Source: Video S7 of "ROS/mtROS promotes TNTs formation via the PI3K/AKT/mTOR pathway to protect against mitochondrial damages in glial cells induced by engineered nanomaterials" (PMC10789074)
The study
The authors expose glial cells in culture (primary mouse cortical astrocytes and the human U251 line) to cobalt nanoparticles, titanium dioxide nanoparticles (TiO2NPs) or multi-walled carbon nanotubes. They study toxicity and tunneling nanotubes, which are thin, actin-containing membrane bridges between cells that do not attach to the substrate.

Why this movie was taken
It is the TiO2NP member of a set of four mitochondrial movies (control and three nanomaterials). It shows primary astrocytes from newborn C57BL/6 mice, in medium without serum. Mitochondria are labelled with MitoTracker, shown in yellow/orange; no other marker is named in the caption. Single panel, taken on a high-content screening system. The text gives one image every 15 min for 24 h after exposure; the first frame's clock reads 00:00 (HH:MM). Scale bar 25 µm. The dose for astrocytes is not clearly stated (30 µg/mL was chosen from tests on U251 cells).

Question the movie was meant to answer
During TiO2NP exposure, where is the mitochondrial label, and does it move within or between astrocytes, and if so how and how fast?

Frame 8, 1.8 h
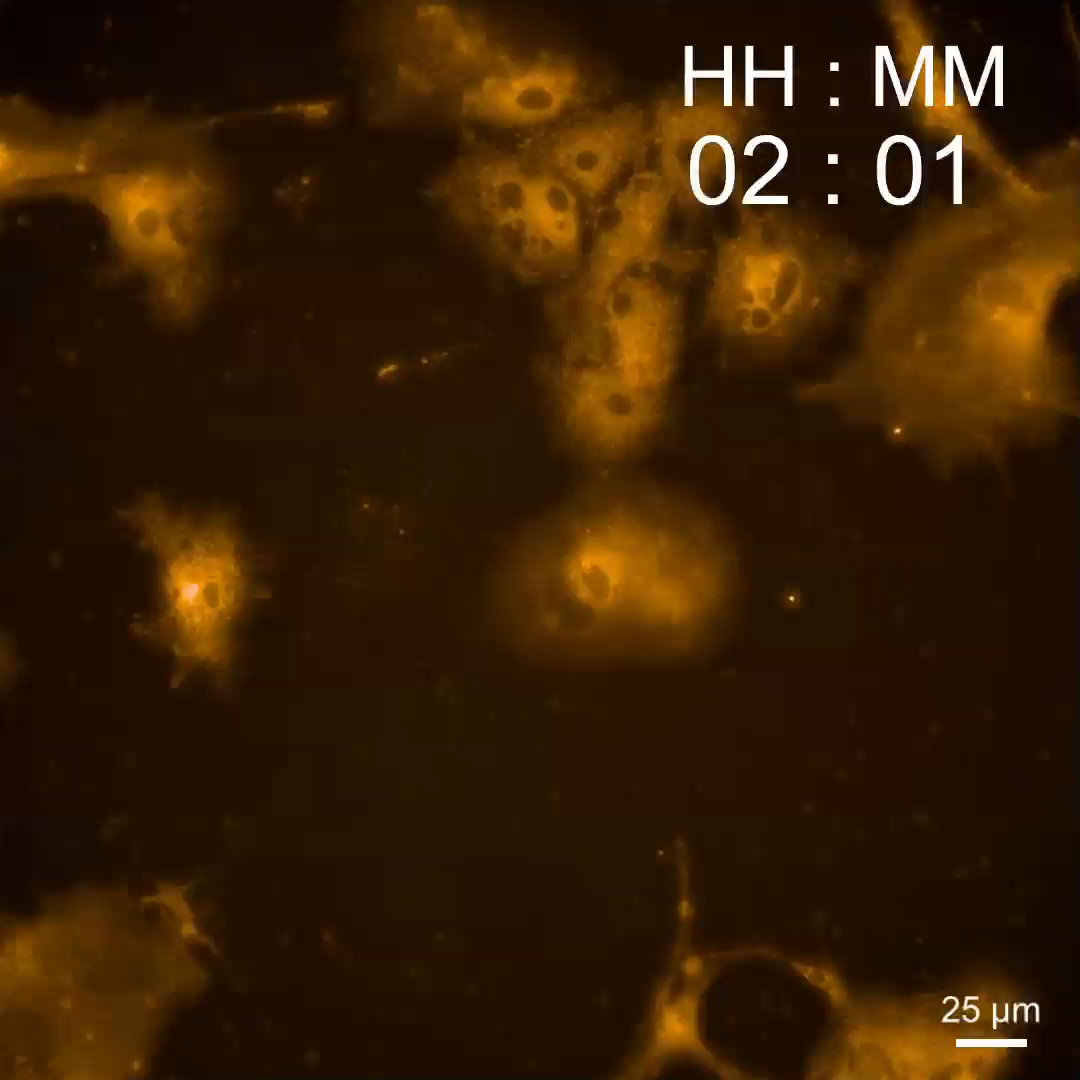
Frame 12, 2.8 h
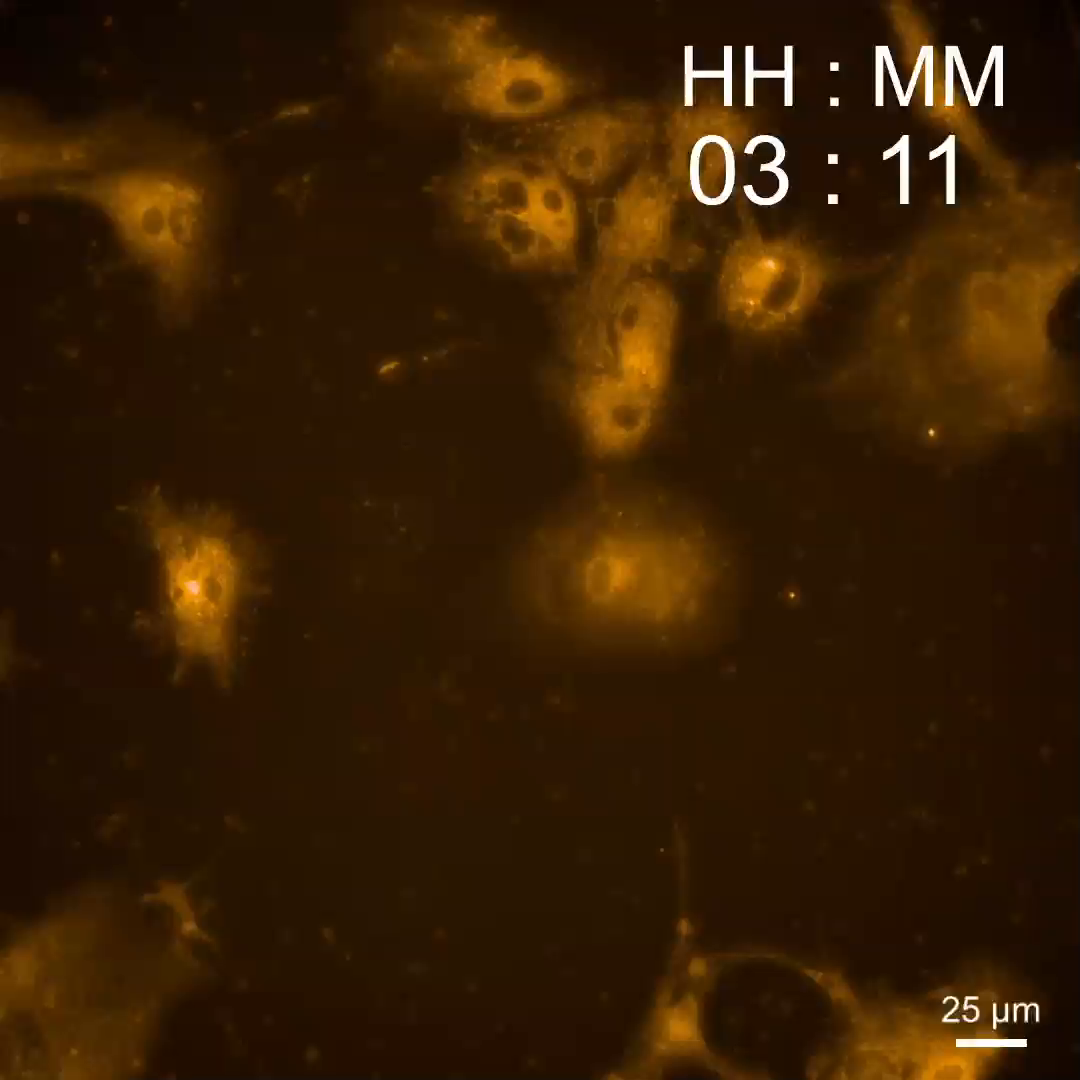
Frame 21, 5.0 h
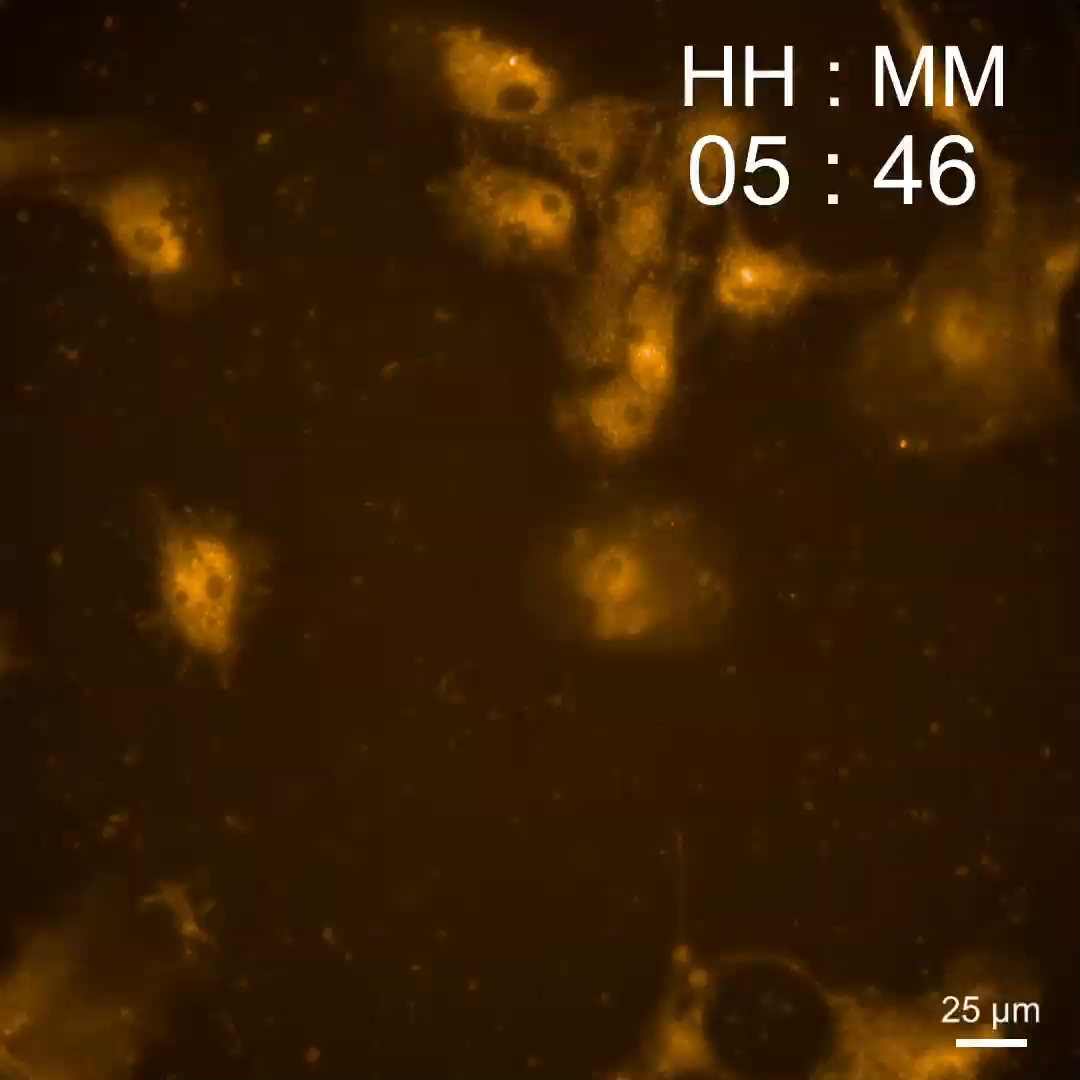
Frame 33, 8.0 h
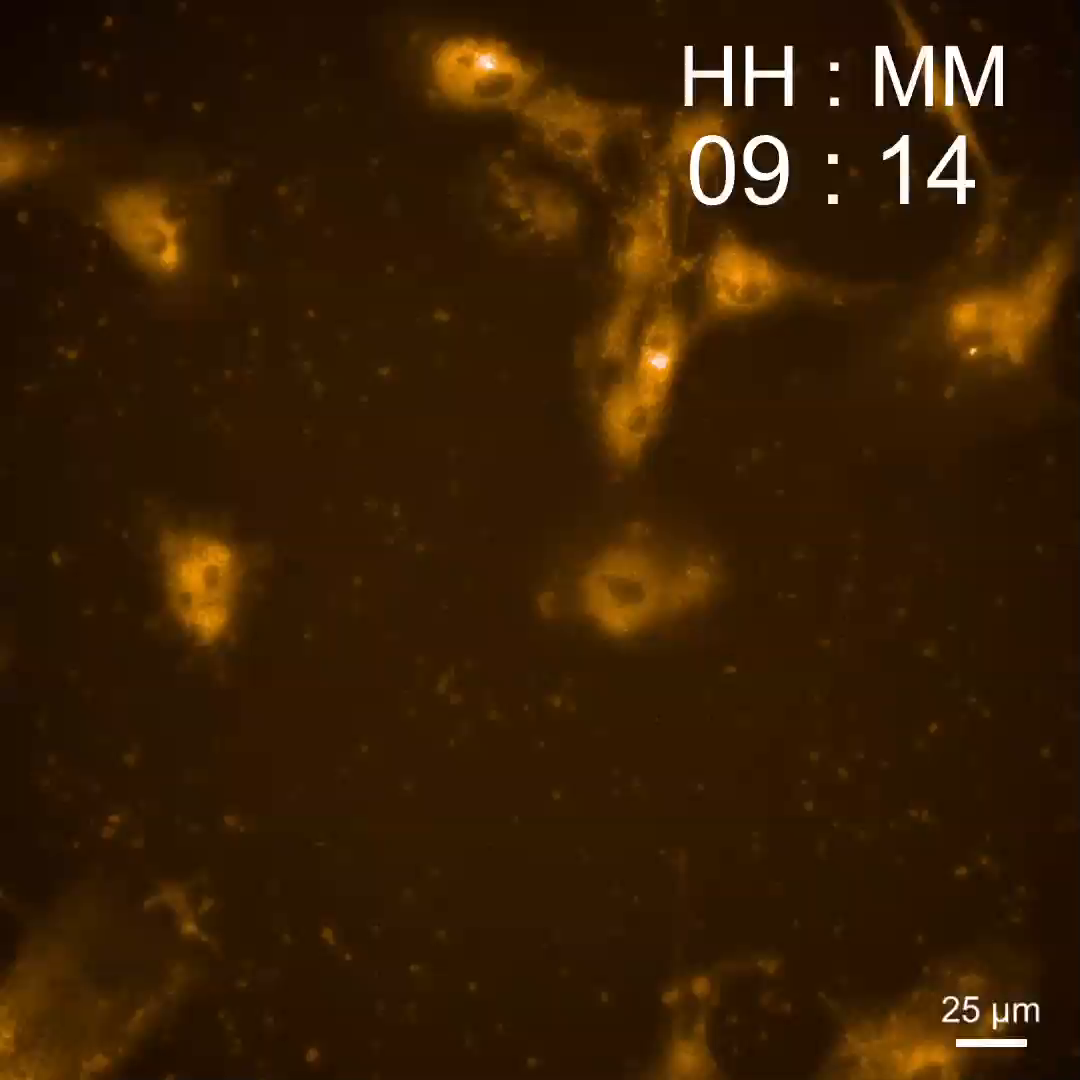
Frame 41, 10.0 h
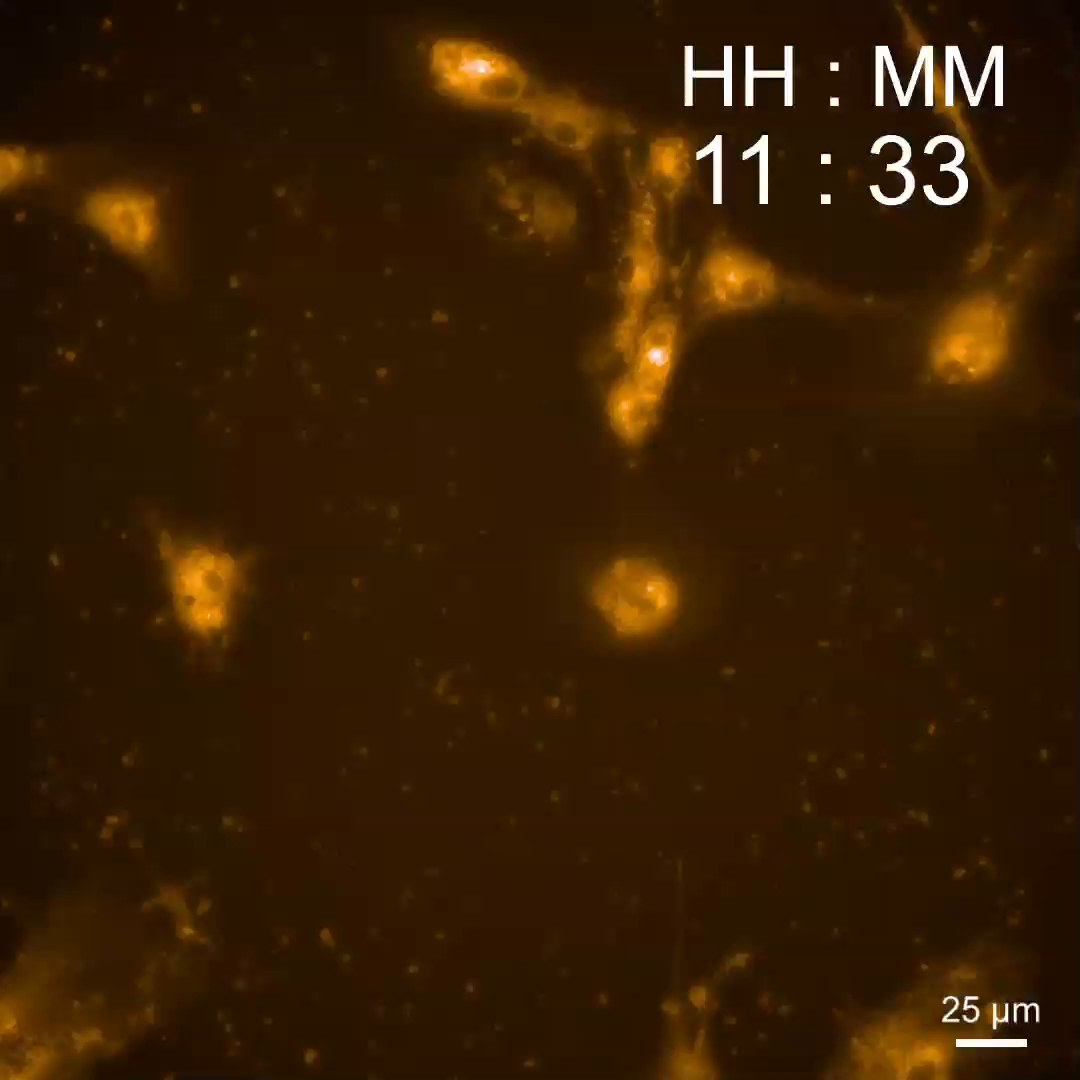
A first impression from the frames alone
The most vacuolated cell loses its cytoplasmic label in about one frame step, just after its vacuoles clear. Seen: irregular clear compartments shrink to leave one dark nucleus around 05:46. Most cytoplasmic label then goes between 06:04 and 06:21 while touching neighbours stay bright, and the nucleus changes from darker to brighter than the cytoplasm. The remnant stays fixed. A focus or illumination change would hit neighbours too. Inference: membrane failure with dye leaving mitochondria and binding nuclear contents. The order (vacuolate, clear, collapse) suggests clearance could be vacuole rupture or emptying before death instead of recovery. It is a single cell.

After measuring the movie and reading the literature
One vacuolated astrocyte probably bursts; another clears and persists
In a dish with titanium dioxide particles, one astrocyte whose clear bubbles had faded lost about two thirds of its mitochondrial dye in roughly half an hour while a membrane dye spread over its footprint, as expected if it burst, but a second cell whose bubbles faded in the same way did not, so bubble clearing did not settle the fate of these two cells.

What cannot be tested comes first. The video has no viability dye, nuclear dye or endolysosome marker, so lysis is inferred and the cause is unknown.

The first reader saw a real event. The upper-left astrocyte of the central group grew two clear vacuoles from about frame 7. They faded over frames 15-20, leaving one dark nucleus. Its MitoTracker signal then fell by 45% in the step 22->23 and 65% over 21->24, while the adjoining column changed from 66.4 to 65.4 and background and sharpness were steady. One overlapping neighbour fell 24%. Focus, drift and repeated frames do not explain the event. The remnant stayed put.

The best evidence came from another file. The DiD movie listed as Video S3 is the same field in a second channel. At frames 23-24 a flat DiD sheet appears across the cell's earlier footprint and persists. A second cell, at the right edge, shows the same pair of changes at frames 46-48. So 2 cells of one field probably lysed. The control DiD movie has no sheet as large as the target's, but the second cell's scan fragments overlap the control range, and its measuring box barely rose; that event rests on the images. The sheet's left part lags the dye loss by a frame, and glare from the saturated soma may add to it. I put lysis of the target at about 0.8.

Two parts of the reader's account are not supported. The nucleus is not shown to become bright: its old position dims from 136 to 74, and the bright body lies about 4 um away and is three to four times larger than the nuclear shadow. And vacuole clearing did not decide fate in the 2 cells measured: the target collapsed, but a small cell to the right cleared similar compartments by frames 16-20 and persisted. Two cells cannot show whether clearing raises risk. The clearing was gradual; serial small ruptures remain possible.

Fig. 3 uses this field for tethers only, and the passages I read do not discuss this cell, vacuoles or lysis. The nearest known result is vacuole rupture with death about 27 min later in acinar cells (PMC6023832); vacuolation ending in rupture is known as methuosis in U251 (PMC3118192). What is new is only the instance. TiO2 cannot be named as the cause from one field.

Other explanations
1. Vacuole rupture killed the target (about 0.15; a subset of lytic death). For: clearing ended about 35-50 min before; in acinar cells death came 27+/-4 min after rupture (PMC6023832). Against: gradual fading over 4-5 frames (serial ruptures not excluded at 17-min frames); the right small cell cleared dark compartments of similar or greater depth (0.48 of core, about 108 um2 at frame 13, which may include its nucleus; 4.6-6.6 um2 at frames 16-17, 15.1 at 18, 1.6 at 19, with brief rises to 23.4 at 26) and kept a bright, moving body and process to the end (movie); the second lysing cell showed no obvious vacuolate-and-clear sequence (by eye).
2. Mitochondrial depolarisation with intact membrane (about 0.1). For: MitoTracker Red depends on potential; main loss precedes the left DiD sheet by a frame. Against: sheet, immobility, second cell.
3. Focus, illumination, drift or duplicated frames (<0.02). Against: checks.
4. Retraction or detachment out of focus (about 0.05). For: box signal was already falling at frame 22. Against: fixed remnant in place.
5. Dye binding nuclear contents: cannot tell. The old nuclear position dims and the bright body is offset; channel bleed-through is possible (both channels look alike at frame 1) and its regression was inconclusive.
6. Stressor other than TiO2 (light, serum-free medium, dye load): open; one field per condition.

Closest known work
Nearest, opened in searched passages: PMC6023832. Giant endocytic vacuoles in pancreatic acinar cells rupture and death follows 27+/-4 min later (n = 30). Same: vacuole loss then membrane failure within an hour. Differs: cell type, tracer-proven rupture; here 1 cell and no proof of rupture.
PMC3118192 (opened): methuosis in U251 glioma, vacuoles expand until the cell ruptures. Differs: no clearing first; small molecule, days.
PMC10353338 (opened): DiI is retained in membranes of dead cells; not the sudden sheet.
PMC10917768 (opened): MitoTracker Red as an unreliable surrogate for mitochondria; passages read do not treat dye loss at lysis.
Abstracts only: PMC7602383 (nano-TiO2 plus UVA, HeLa necrosis), PMC7956429, PMC11581322 (transient vacuolisation).
Left as new: only the instance, namely two cells in one TiO2NP astrocyte field with MitoTracker loss timed against a DiD footprint sheet.

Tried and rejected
Automatic scan for abrupt MitoTracker losses: swamped by clock text, motion and early fading; it neither supports nor excludes events elsewhere. Hole-filling area for vacuoles: fails when vacuoles touch or open to the edge; replaced by grey-closing depth, which rises again after frame 22 from gaps in the remnant and is read only up to frame 22. First detailed script returned nothing, rerun smaller. MitoTracker/DiD bleed-through regression (r 0.76, 0.60, 0.48 at frames 22, 28, 41): inconclusive. DiD lamella box for the second cell: about 30->37, mostly missed the sheet, with a one-frame ring artefact at frame 44.

